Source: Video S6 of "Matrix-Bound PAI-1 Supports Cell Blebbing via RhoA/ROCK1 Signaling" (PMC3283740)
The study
The authors seed SW620 human colorectal cancer cells on glass coverslips coated with either collagen or PAI-1 (plasminogen activator inhibitor type-1, a protein abundant around aggressive tumours), without serum. They sort the cells into spindle-shaped, blebbing and round, and test how the coating relates to cell shape and signalling.

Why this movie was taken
It is one of the live recordings of cells on the PAI-1 coating, used to look at the behaviour of individual cells. The coating is PAI-1 14-1b, a mutant that stays active for a long time, normally used at 20 µg/cm². The cells are unlabelled; the methods describe time-lapse phase-contrast imaging with a 40× objective at 37°C, so grey levels show optical relief and not a marker. Single panel, no printed clock. Recording is from 17 h after seeding, one image every 2 min, 81 frames in the file. Scale bar 10 µm.

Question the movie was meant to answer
What do the shape, surface and position of individual SW620 cells do over time on this coating?

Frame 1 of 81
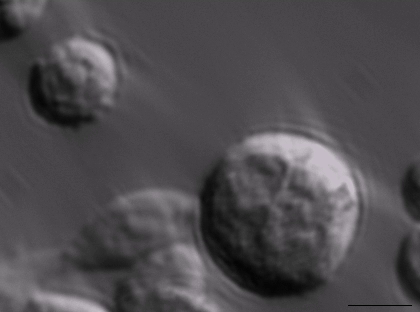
These SW620 cells, a line from a lymph-node metastasis of a colorectal tumour, face a choice between gripping the surface and spreading or staying round under their own cortical tension. The cortex, a thin actin and myosin II network beneath the membrane, pulls inward against the cell's internal pressure. Where it weakens or detaches, pressure pushes out a bleb, which normally retracts once actin and myosin reassemble beneath it. Spindle cells instead rely more on adhesions and actin-driven protrusion. In other work, PAI-1 inhibits the proteases uPA and tPA, binds vitronectin, and can signal through LRP1; contractile Rho–ROCK signalling favours rounded, blebbing shapes. The recording asks which behaviour individual cells adopt on PAI-1, and whether it moves them.

After 17 h the most visible cells remain round. The largest, about 25 µm across, has a taut, smooth outline with no obvious bleb or spread lamella, and a coarse, granular interior. That is big for a single SW620 cell, so it may be swollen, polyploid or preparing to divide. A neighbour about 13 µm wide has a lumpier surface, possibly small blebs. Beside the large cell, a crowded group looks less spherical, perhaps partly spread. One frame cannot show whether any surface is active.

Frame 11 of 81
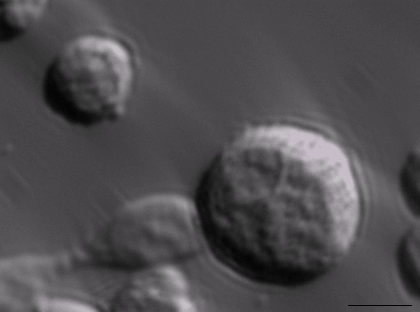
The smaller round cell is actively blebbing. Its outline becomes knobbly, then angular, pushes out several small bumps on one side, smooths, and by 20 min has a new bump on the opposite side. Changing bump positions and smooth spells between them suggest local cortical failure followed by actomyosin repair, although the cortex itself is unseen. The cell rocks back and forth, ending only 2–3 µm away, so this blebbing has not clearly produced directed migration; weak adhesion probably lets it wobble.

The large body keeps its size and smooth outline, suggesting balanced tension and pressure. Its branching internal seam persists, so my single-cell reading needs caution: this could be several cells compacted together, with the seam marking their contacts.

Next to it, the flatter cell has drawn into a compact oval with a ragged tapering tail, while the cell below has shifted away. Retraction from remaining attachments probably explains the tail, so rounded and adherent behaviours coexist on PAI-1.

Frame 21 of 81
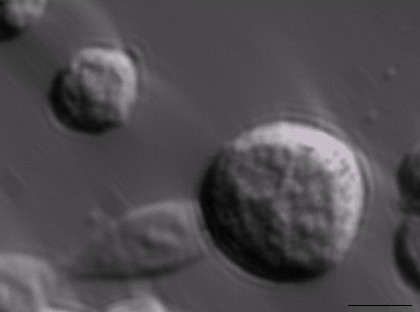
The flatter cell beside the large body takes on a spindle outline, so at least one cell here holds a polarised, adherent shape. Over 20 min its ragged, beaded tail fills out into a smooth taper, while its other end sharpens against the large body. From tip to tip it stays about 21–22 µm long, so it reshapes more than it lengthens. Its interior stays thin enough to show detail, possibly the nucleus. After the earlier retraction, actin-driven spreading back along the remaining tail is a likely cause, though actin is not seen. Meanwhile the neighbours below and at its tail draw away, which may free space or stretch the cell through shared contacts.

The small round cell keeps blebbing. Its bump disappears within about 4 min, then bumps rise on opposite sides, smooth and return. This fits repeated cortical failure and repair, yet its net shift is only about 2 µm, still no more than wobble.

The large body keeps its size and internal seam and shows no sign of dividing.

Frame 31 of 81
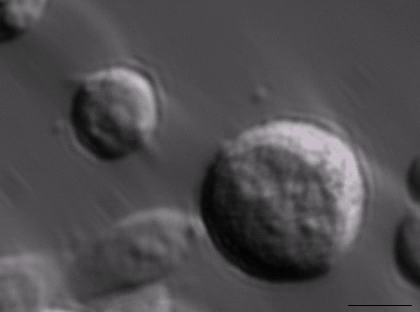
The small round cell now puts out a slender process and changes position, going beyond the earlier wobble. Its surface is still knobbly early on, then mostly smooth, so blebbing appears to ease. A thin process about 5 µm long appears after 12 min and points toward the large body. The cell had already shifted about 2 µm sideways; over the 6 min after frame 28 it moves about 3 µm roughly toward the process, which becomes a short spike. As it does so, a fine thread about 3 µm long is drawn out on the opposite, trailing side. That thread is probably a retraction fibre left on an old attachment. An actin-rich process that grips in front while actomyosin pulls the rear free would fit, and a freely drifting cell fits less well, but adhesion itself was not seen.

The spindle cell becomes shorter, broader and less tapered. Its end pulls back from the large body except at a narrow corner, so its elongation is reversible, perhaps through lost adhesion or crowding from the cell below.

The large body remains round, but its seam blurs, weakening the case for fixed cell–cell borders; a focus change could contribute.

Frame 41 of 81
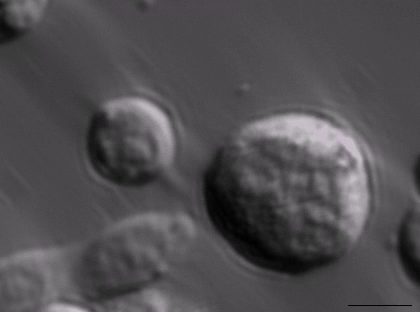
The small round cell is now clearly moving, because the fixed position of another cell nearby rules out a shift of the whole field. It stays nearly in place for about 6 min, then travels most of its roughly 5 µm over the next 14, narrowing its gap to the large body from about 10 to 5–6 µm. Its earlier spike broadens into a corner and almost disappears, and movement starts before a new thin process, about 5–6 µm long, appears on the same side. Leading by a gripping process is therefore only one possibility; cortical contraction or loosened adhesion would also fit. Its leading side stays smooth while a few small bumps remain at the rear, so blebbing is not evidently leading this step.

The spindle cell's tip rounds into a small knob and loses contact with the large body, which itself shifts nearly 2 µm away. Lost adhesion or tip retraction may both contribute.

The large body's branching seam stays blurred and pale, dark-rimmed patches show inside instead. Internal borders or organelles at another height could both look like this, so whether it is one cell or several remains open.

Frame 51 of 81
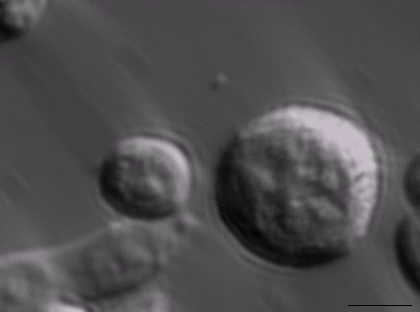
The small round cell travels along its slender process and ends up against the spindle cell, not the large body. The process is clearest at about 4 min, reaching into the space between those two neighbours, then shortens and thickens as the body advances. The body covers most of its roughly 6 µm in the first 14 min, then nearly stops as it settles against the spindle cell. A process that shortens while the body moves up to it would fit pulling on an anchored tip by actomyosin. However, its far end runs into the knob that the spindle cell's tip had already formed, so whether the small cell's own tip stays fixed cannot be told, and adhesion remains unseen. The knob left between them could belong to either cell.

The small cell flattens slightly beside its neighbour. Its leading side stays smooth and only small bumps come and go at the rear, so blebbing again does not lead, though contraction at the rear could still help push it forward. Contact is likely, but overlap at different heights is possible.

The large body stays round and moves about 1.5 µm away, perhaps because its grip is weak.

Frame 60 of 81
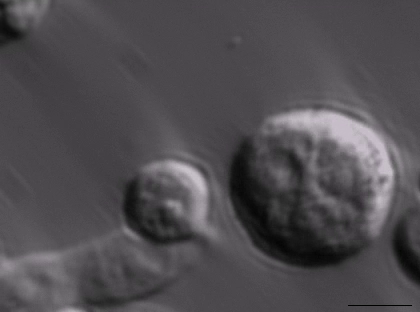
The small round cell resumes travelling, so its stop against the spindle cell was only a pause. It moves about 5 µm, mostly between roughly 4 and 12 min, then nearly halts over the spindle cell's end. Its short process now joins the small cell's outline, suggesting that the earlier knob was at least partly its own. The process advances with the body, which is not what pulling on a fixed tip would give; repeated re-gripping, or movement along the neighbour's surface, could explain this better. Its surface shows only slight bumps, mostly at the rear, so blebbing still does not lead.

From about 10 min, the large body's seam returns as a branching partition between two rounded compartments and a granular region. Its upper arm lies close to where it lay in the first 40 min, so it was probably out of focus in between, not lost. This favours several compacted cells, though a multinucleate cell remains possible. The outline shows no cleavage furrow. The body also shifts about 2.5 µm away over the same minutes; rolling could have brought the seam back into view, but its similar orientation makes a change of focus or height at least as likely.

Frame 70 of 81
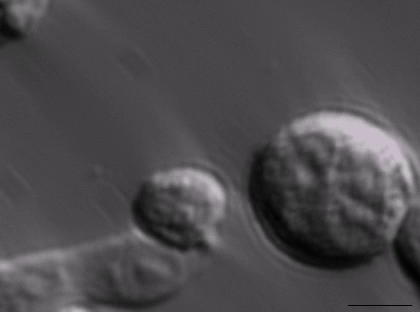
The small round cell advances again, and this step suits anchored pulling. For about 10 min its body barely moves while its process lengthens to a thin rod roughly 4–5 µm long. The body then moves nearly 2 µm within about 4 min as the process shortens and its tip stays roughly in place. A gripping tip and actomyosin contraction would explain this order, though neither is seen. The cell then sits wider and lower, its lower edge rough beside the process, perhaps from small blebs or ruffles that follow the step.

The large body drifts steadily, about 3 µm. By about 10 min it meets or overlaps the neighbour beyond it, and its outline flattens there while it keeps moving, so the contact does not stop it. Its branching partition mostly travels with it, which speaks against rolling and suits borders between compacted cells; no furrow appears. The seam fades only at the end.

The spindle cell's end rounds into a blunt lobe with a clear oval, probably nucleus, inside, so its taper there is lost again.

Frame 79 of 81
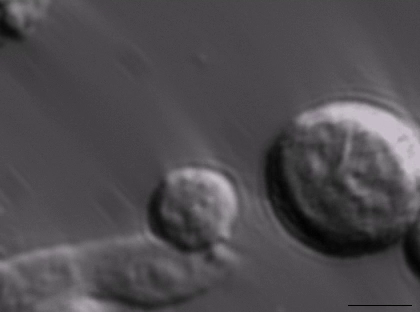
The spindle cell re-extends beneath or beside the small round cell, so its blunt end was another temporary retraction. Over 18 min the lobe gains roughly 4–5 µm and tapers toward the small cell's process; actin-driven spreading with new adhesion is the likeliest cause.

The small cell creeps less than 2 µm the same way, only a little faster at first. Its process does not simply shorten against a fixed tip: it advances, briefly frays, and ends as a knob over the spindle cell's tip, separated from its own body by a notch, so which cell the knob belongs to is unclear. This fits anchored pulling poorly; the small cell may be partly carried by its neighbour, or crawling along it. Its surface turns lumpy late on, then smooths, with no large bleb leading.

The large body drifts another 3 µm or so, still against its neighbour, and stays round and unfurrowed. Its seam resharpens into a thin, straight line that travels with it, fitting a border between tightly compacted cells, though without a membrane marker an internal fold or multinucleate cell remains possible.

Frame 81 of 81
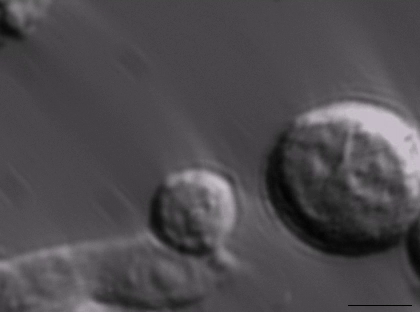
The small round cell almost stops, moving about 0.5 µm in these last 4 min, but it rearranges its edge. The corner above its process smooths away, and by the end the process runs continuously from its body, so the knob over the spindle cell's tip is probably the small cell's own. Local cortical tension probably reabsorbed the corner. The large body and spindle cell hardly change.

Over 160 min, the small cell shifts from active blebbing to stepwise travel, ending about 28 µm from its start and still round. During most of that travel a thin process points ahead and the leading side is smooth, while small bumps persist at the rear. Blebs therefore did not visibly lead its movement, though contraction at the rear could have helped. The spindle cell repeatedly extends and retracts, and the large body drifts without dividing. These shapes are dynamic and coexist on PAI-1, but without the collagen comparison this movie cannot show that PAI-1 causes them.

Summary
Cell shape here probably reflects a balance between inward cortical actomyosin tension, internal pressure, adhesion and actin-driven protrusion; none was labelled. From 0 to 40 min the small round cell blebs and mostly wobbles. By about 52 min it extends a slender process, and soon afterwards a fine trailing thread, and begins travelling in steps. It moves about 16 µm between 40 and 100 min, reaches the spindle cell, then advances along or over that neighbour and almost stops by 160 min. It ends about 28 µm from its start (about 10 µm/h). Steps measured every 20 min sum to about 30 µm, so the path is persistent on that scale, although the cell jitters from frame to frame.

The spindle cell takes on a tapered outline by 40 min, shortens by 60 min, is blunt at 138 min and has re-extended by 156 min. The large body stays round, with no furrow, and drifts about 12 µm in a different direction, meeting a neighbour at about 128 min. A nearly stationary cell at the field's edge argues against a whole-field shift.

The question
The movie answers this partly. Round, blebbing and spindle shapes coexist on PAI-1, and individual cells change. The small cell blebs in frames 1–21, then travels while round, with a process ahead (clearest at frames 27–28, 39–44 and 61–65), a smooth leading side and small bumps at the rear. The spindle cell reversibly extends and retracts (frames 21, 31, 70, 79). The large body keeps its shape but changes position (frames 1 and 81).

Large blebs did not visibly lead movement. Blebs grow within tens of seconds (PMC9337749), so images every 2 min miss many, and vertical ones would not show. In another recording on this coating, cells blebbing all round hardly move (about 2 µm or less in 200 min), so blebbing alone need not produce travel. Adhesion, force and signalling are unseen. One field of few cells, without collagen for comparison, cannot show that PAI-1 causes these behaviours.

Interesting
1. The small cell's leading side smooths as a process appears and persistent travel begins, while its rear stays bumpy. This could mark a switch from all-round cortical blebbing to polarised motion, with actin protrusion in front and contraction behind. I am moderately sure of the sequence, unsure of the mechanism. In another recording on PAI-1, a round cell also puts out a thin process and then spreads into a spindle. In other work, ROCK inhibition combined with PDGF removes blebbing and elongates SW620 cells (PMC3492328). Test: image LifeAct, myosin II and a membrane marker at intervals of seconds, with ROCK or Arp2/3 inhibition.

2. The small cell approaches the spindle cell and stays beside or over it. It may use its neighbour as a foothold, or follow a local cue; chance is possible. Fine fixed streaks on the substrate run in roughly the direction of its process and path, so guidance by the surface is another option, although relief contrast may favour lines at that angle. My confidence is low. Test: track many cell pairs against randomised paths, on smooth and scratched coatings, using 3D imaging and blocking E-cadherin or integrins.

3. The large body drifts while its partitions mostly travel with it; the seam blurs for about 70 min and returns in nearly the same place. It could be a compacted cluster, a multinucleate cell, or one cell inside another. I favour a cluster, with low to moderate confidence; active movement versus passive drift is unresolved. Test: confocal membrane and nuclear labels, plus beads to report flow.

